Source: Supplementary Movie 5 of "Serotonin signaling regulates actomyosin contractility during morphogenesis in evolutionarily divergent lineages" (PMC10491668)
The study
The authors alter serotonin synthesis and serotonin receptors in Drosophila embryos, and block the receptors in chick embryos, and examine myosin II, cell behaviour and tissue movement during axis extension.

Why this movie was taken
It is the gain-of-function test for tryptophan hydroxylase (Trh), the rate-limiting enzyme of serotonin synthesis. Overexpressing it is presumed, not measured here, to raise serotonin. The tissue is the live ectoderm during germ-band extension. Top row: control; bottom row: Trh overexpression (Trh++, UAS-Trh driven by 67GAL4). Left column: sqh::mCherry, the tagged myosin II regulatory light chain; right column: Ecad::GFP, E-cadherin, which outlines cell junctions. Both are shown in grey. In the paper, vertical junctions are the dorsal-ventral oriented ones and transverse junctions the anterior-posterior oriented ones. Each frame is a maximum projection of the 10 apical planes, 0.5 µm apart, taken every 15 s with a 100x objective. The printed clock runs from -05:00 to 20:00 (min:sec); what time zero marks is not stated for this movie. Scale bar 10 µm.

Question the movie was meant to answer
Does Trh overexpression change the amount or distribution of myosin II, at junctions or across the apical cell surface, over time?

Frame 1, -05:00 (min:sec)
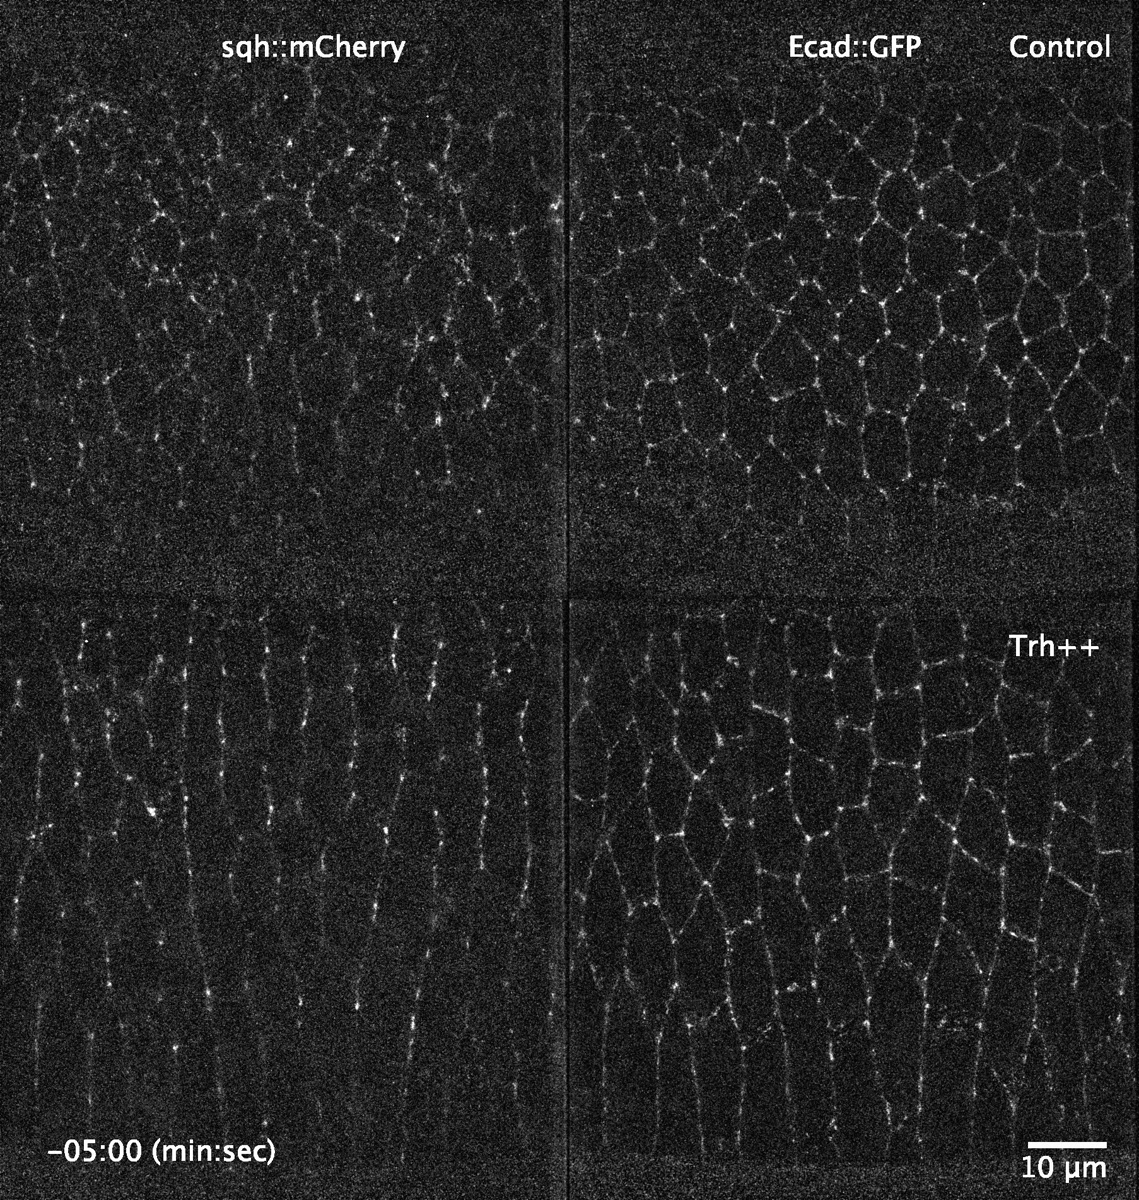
The germ-band ectoderm is a single sheet of epithelial cells joined apically by E-cadherin junctions, which carry the pull of actomyosin. In this tissue, myosin II is known to work in two pools: a medial-apical network that pulses, and a junctional pool enriched on vertical junctions. Together they shrink those junctions so that cells swap neighbours and the tissue lengthens along the anterior-posterior axis. Rho1 signaling through Rok, driven by GPCRs and other surface receptors, activates both pools; the experiment asks whether excess Trh, presumably by raising serotonin, feeds into this control.

The two embryos already differ. Control cells are compact polygons, with sqh::mCherry in weak patches along junctions of several orientations and as specks over some apical surfaces, so myosin is only modestly polarized. Trh++ cells are stretched dorsal-ventrally to about twice their width, and their myosin lies in beaded vertical lines, some spanning several cells like cables, while transverse junctions keep E-cadherin but carry little myosin. Little medial myosin is visible there.

The stretching probably reflects pull from the invaginating mesoderm. In other work that pull deforms germ-band cells without significantly changing myosin planar polarity (PMC11081494), so strain alone explains the lines poorly. A slightly different stage or position could still explain this head start, so the later time course matters more than this comparison.

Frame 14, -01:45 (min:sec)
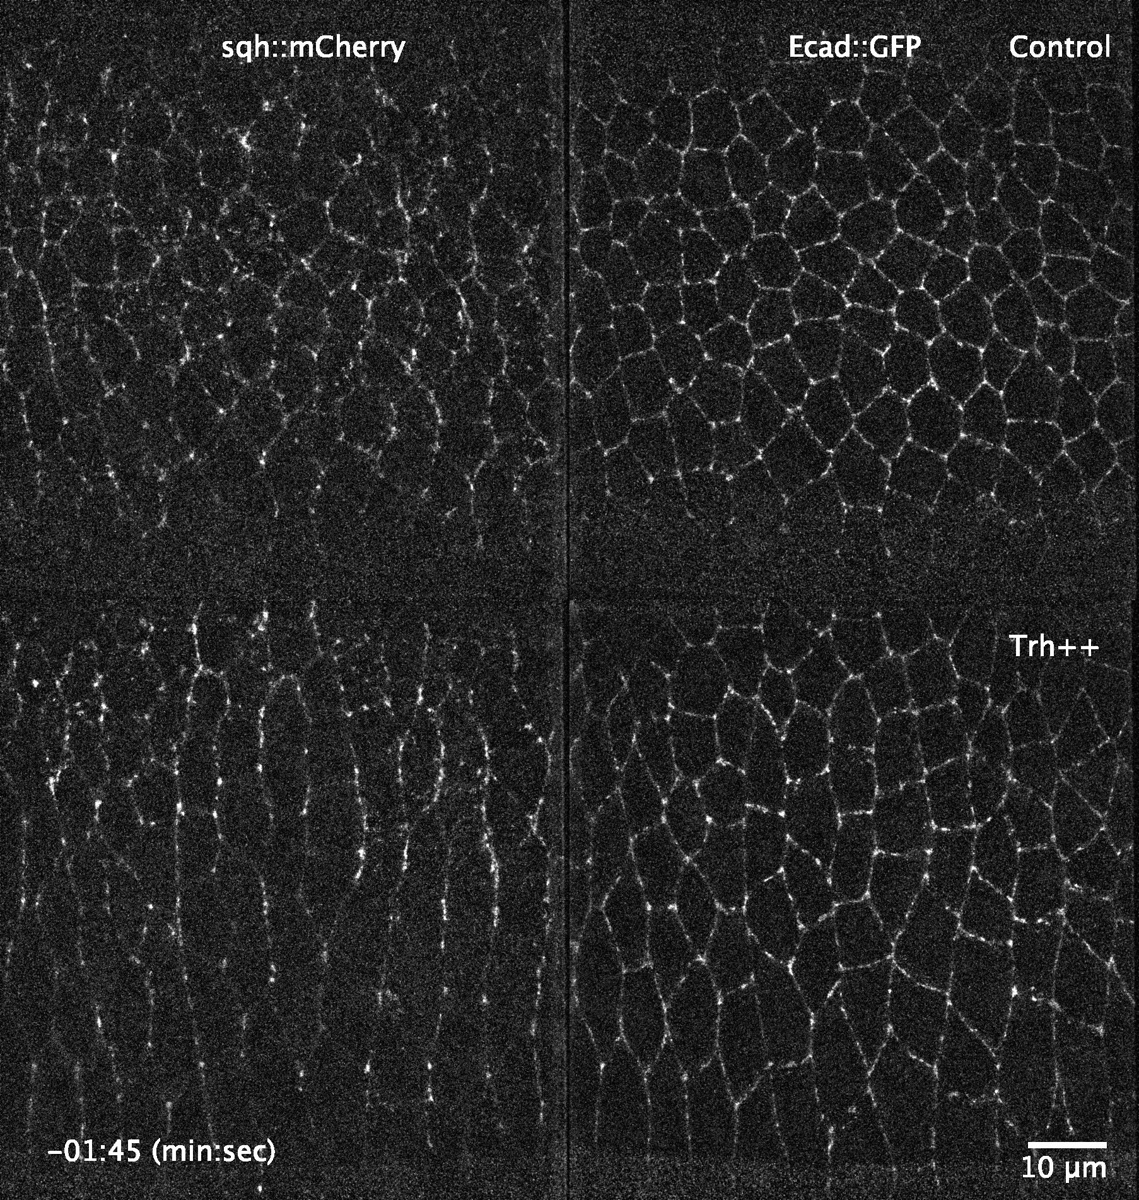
Both epithelia are loading more myosin II onto their junctions while their sheets have already begun to converge and extend. The rise is probably Rho1–Rok signaling ramping up. Each sheet slides 10–12 µm toward the stretched side, presumably ventral, while narrowing dorsal-ventrally by 2–3% per minute and lengthening along the anterior-posterior axis by about 2% per minute.

In the control, sqh::mCherry patches brighten and join into short vertical runs. Some transverse and oblique junctions still carry myosin, and specks persist over the apical surfaces, so planar polarity is only emerging. Control cells change shape little.

In Trh++ cells, myosin strengthens mainly on the vertical lines already present, most clearly in the less stretched half of the field. A few lines now curve around single cells, but medial myosin remains sparse. The field looks rounder partly because individual cells broaden modestly and partly because the most stretched cells slide out as rounder ones enter.

The broadening fits a fading mesoderm pull, contraction of vertical junctions, or both. Because myosin rises as stretch eases, current strain alone seems insufficient to explain it. The control's rise means the increase itself is not Trh-specific.

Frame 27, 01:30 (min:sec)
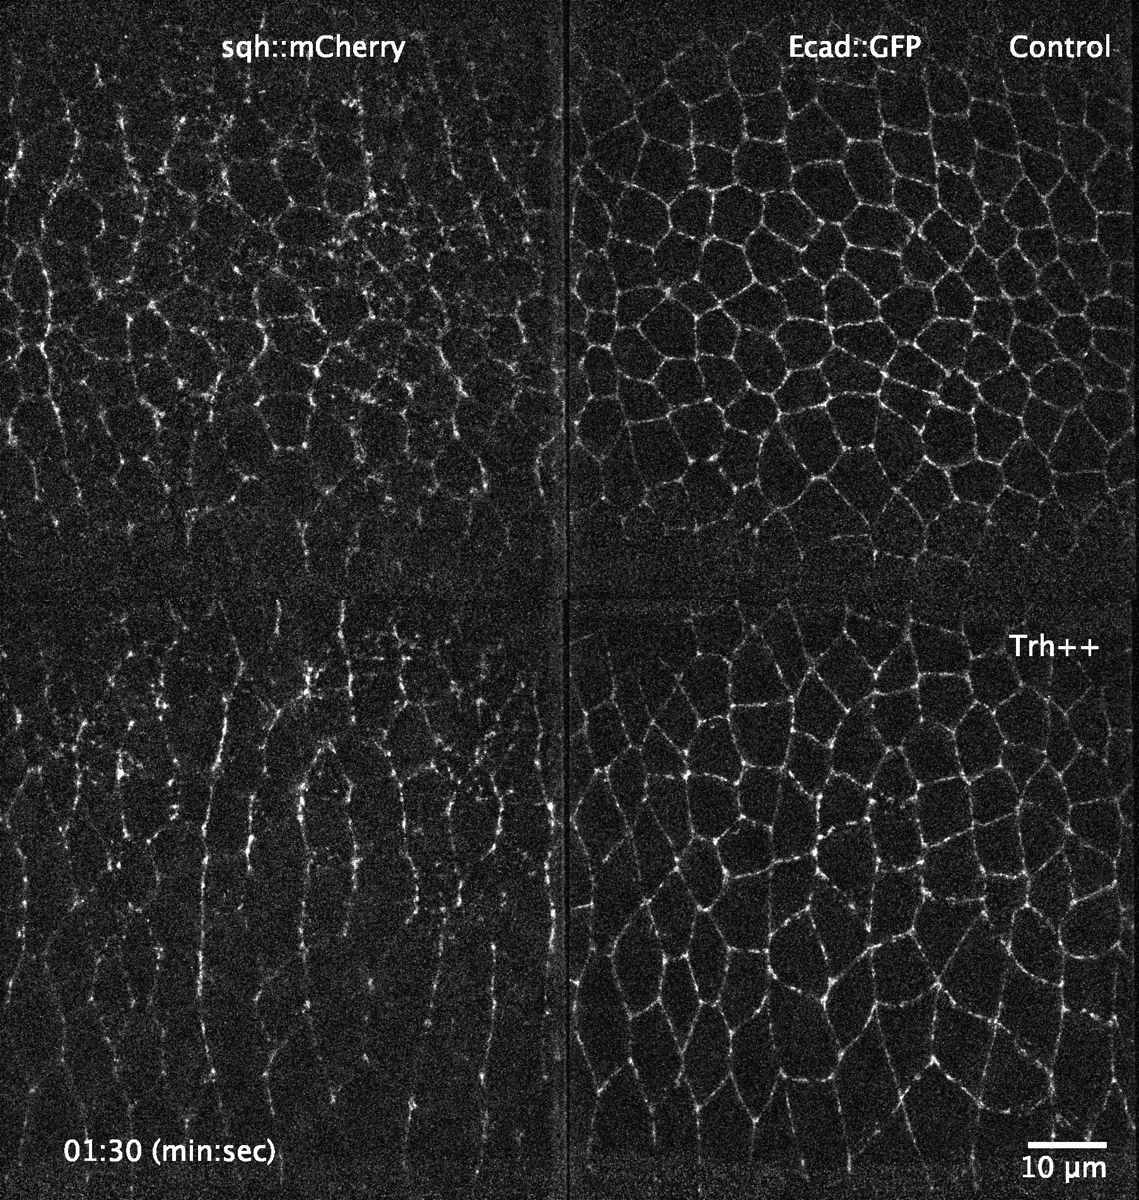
Both epithelia are now collapsing their first vertical junctions as the medial-apical myosin pool joins the junctional one. In Trh++, a few vertical E-cadherin contacts shrink to points by about 00:15, one with a bright sqh::mCherry focus left where it closed; in the control, short vertical contacts close around 01:00. New junctions are not yet clear.

In the control, myosin specks spread over many apical surfaces and change from moment to moment, as expected of pulsing actomyosin. Vertical junctions gain longer runs, yet oblique and some transverse junctions still outline whole cells: vertical junctions hold about 1.3 times the myosin of transverse ones, against about 1.8 in Trh++.

In Trh++, medial specks and small clusters gather in the less stretched half, while the more stretched half stays nearly free of them. Vertical cables persist across several cells, but segments brighten and fade, so junctional myosin is turning over rather than simply accumulating.

Both sheets lengthen at 3–4% per minute. So far Trh++ stands out by cable continuity and polarity, not by a larger medial pool, and a stage difference could still contribute.

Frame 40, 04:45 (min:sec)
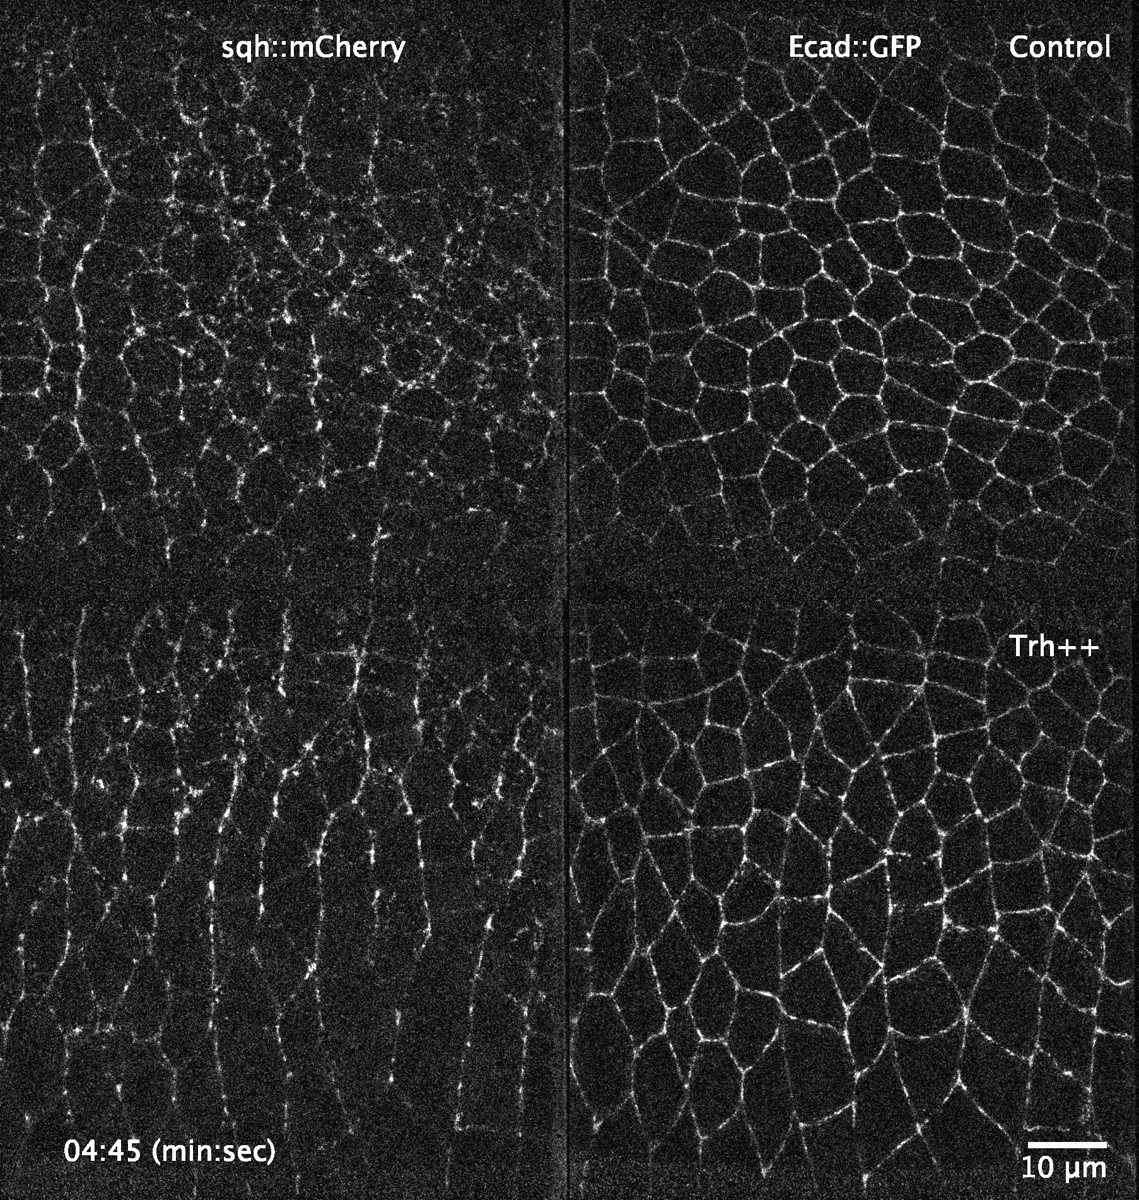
Both tissues are completing neighbour exchanges while using both myosin pools. In Trh++, vertical contacts that had closed to points reopen as short junctions between the cells above and below by about 03:00–04:00, in at least three places; in the control, one such new transverse junction reaches about 1 µm by 04:45. This is the expected step by which polarized myosin lengthens the sheet, and both sheets are extending, the control faster.

In the control, medial sqh::mCherry clusters gather over single cells or small groups and disperse within about a minute, as expected of Rho1-driven pulses. One vertical cable persists throughout, so junctional myosin can be much longer-lived. Control cells pass from compact to slightly wider along the anterior-posterior axis.

In Trh++, vertical myosin lines occupy more of the formerly stretched half, largely because rounder, myosin-bearing cells move into it; the original cells broaden more slowly. Medial specks remain mostly in the rounder half, less dense than in the control. A few transverse junctions gain faint myosin, so polarity is strong but not absolute. Stage or position could still contribute.

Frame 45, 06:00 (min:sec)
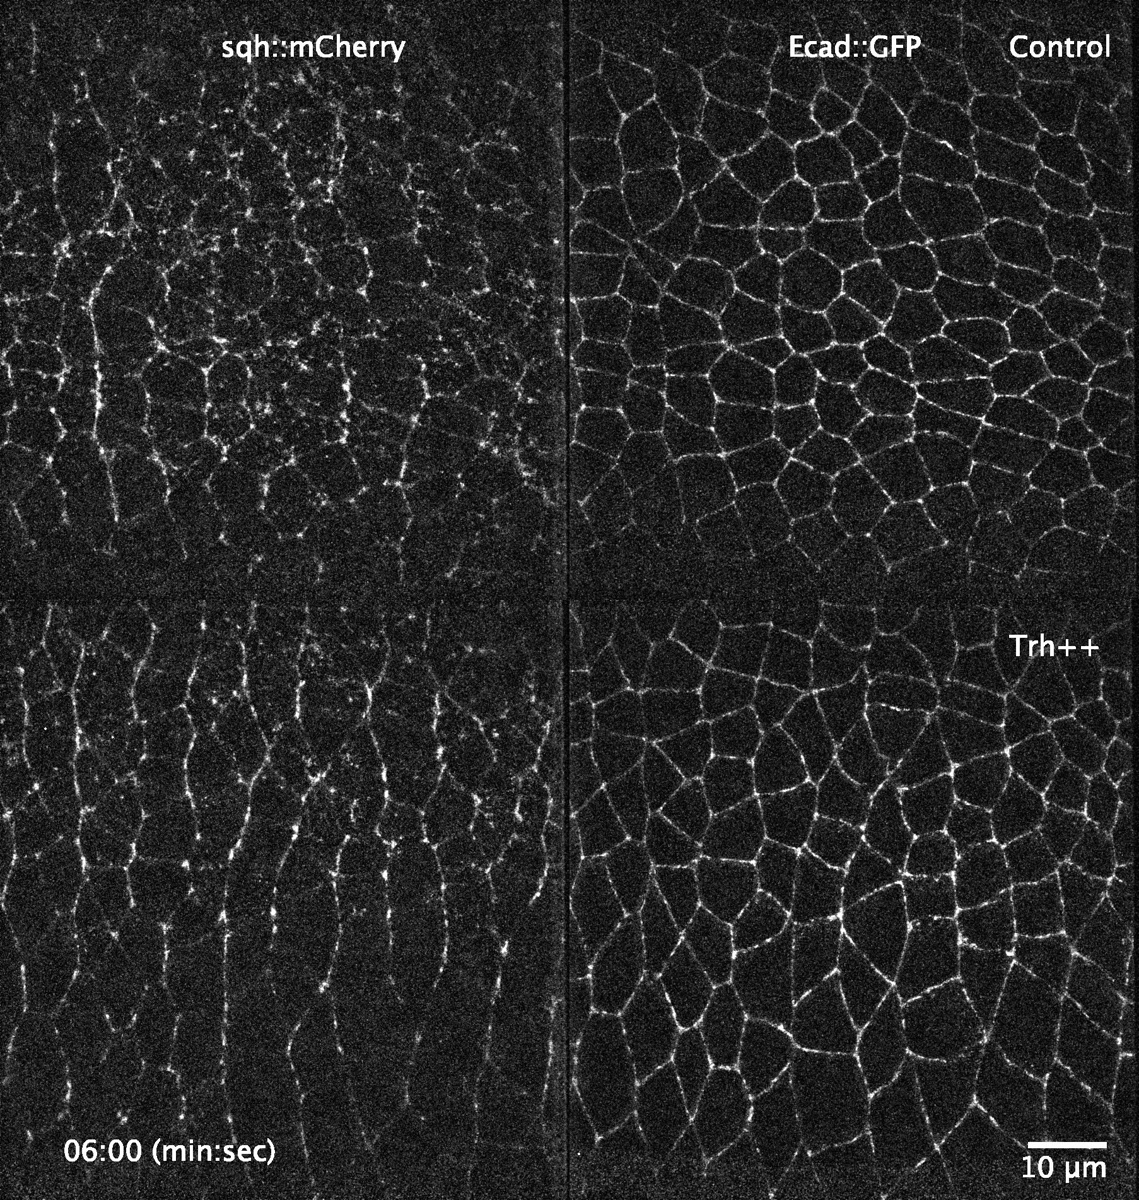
Trh++ cells are consolidating junctional myosin II into supracellular cables, while the control keeps dividing its myosin between junctions and apical surfaces. In Trh++, vertical sqh::mCherry lines in the rounder half link into longer runs across several cells, roughly one per cell column. Medial specks there persist but are sparse. Oblique and transverse junctions carry weaker myosin even though E-cadherin outlines them fully, so the polarity lies in where myosin is recruited or stabilised, not in loss of adhesion.

In the control, medial clusters keep changing place, including a temporary ring around one cell that largely fades. The long-lived cable stays strong, and control polarity is catching up: vertical junctions now hold about 1.7 times the myosin of transverse ones, against 1.9 in Trh++.

Cable tension could itself stabilise myosin, as shown in other work on this tissue. Both sheets are rearranging under this load. Four cells meet at a point in each embryo by about 05:15 as a vertical contact closes, and the control's earlier new transverse junction keeps growing. Both sheets lengthen by 3–4% per minute, with cells widening slightly along the anterior-posterior axis.

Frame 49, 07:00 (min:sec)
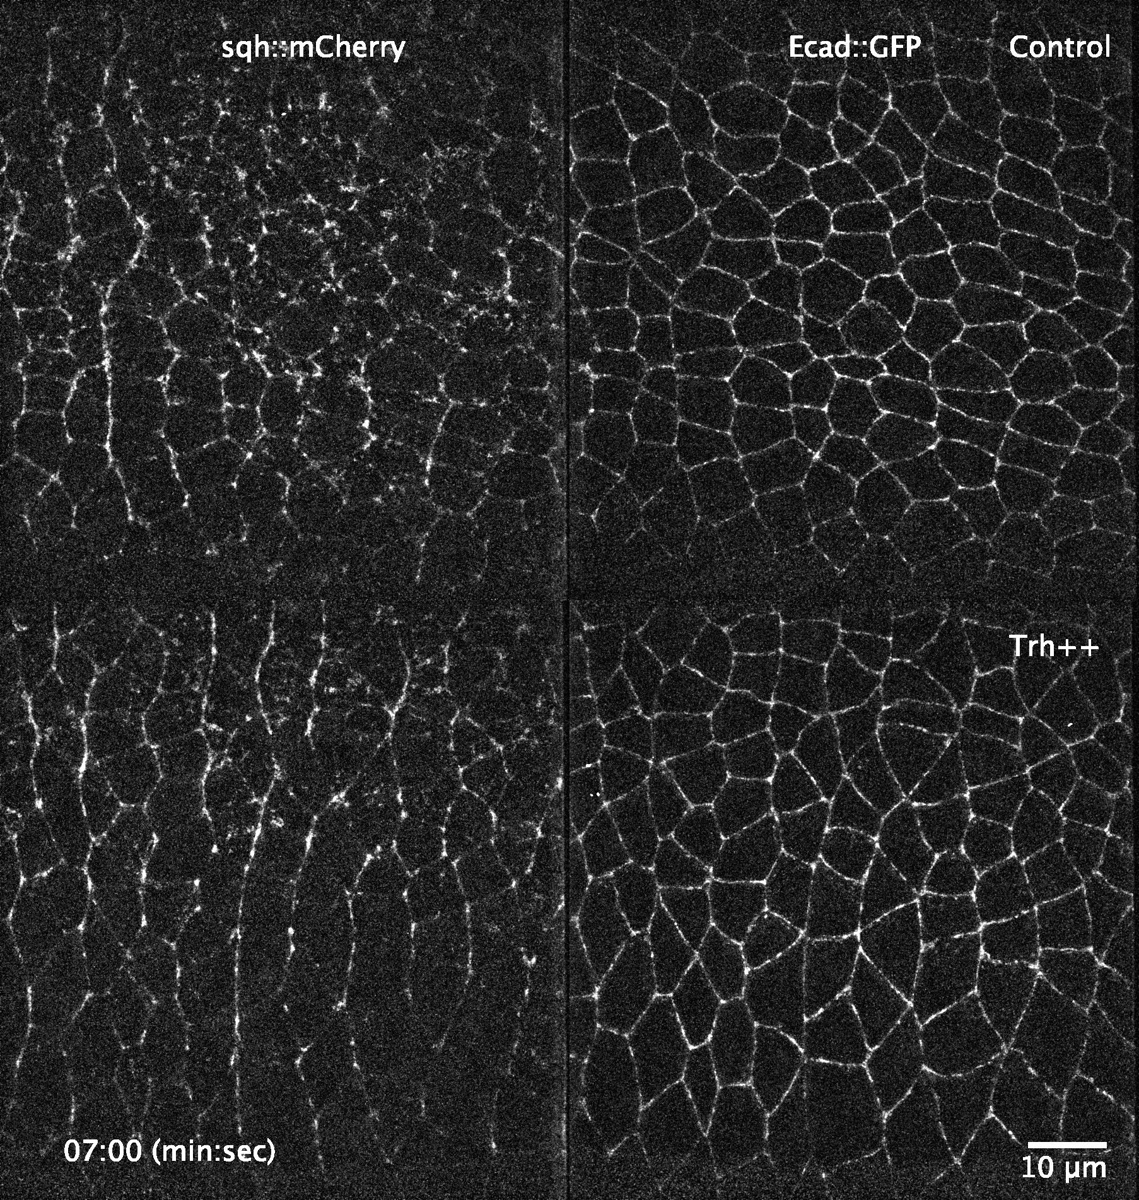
Both tissues are remodelling their actomyosin while extending, and the control is now also linking its junctional myosin into a longer line. The persistent control cable joins myosin-rich junctions beyond one end and spans more cells, so supracellular cables are not unique to Trh++. It may be a parasegment boundary, where prominent cables form in other work (PMC4915814). Medial sqh::mCherry clusters keep regrouping over neighbouring control cells.

In Trh++, the cables hold their positions relative to the cells, but their segments thin and brighten within the minute, and gaps open in some. Such exchange fits local Rok activation and phosphatase-driven loss along a stable polarity cue. Small medial clusters come and go without becoming denser.

Neighbour exchange continues. In the control, a four-cell meeting point has opened into a transverse junction by 07:00, and another four-cell meeting persists in Trh++. Cells farther along the axis move faster, which rigid drift cannot produce; both sheets lengthen by 3–4% per minute.

Per junction, vertical enrichment is now similar in the two embryos, about 1.8-fold. Trh++ cables look more widespread largely because its vertical junctions are longer and its medial pool is sparser.

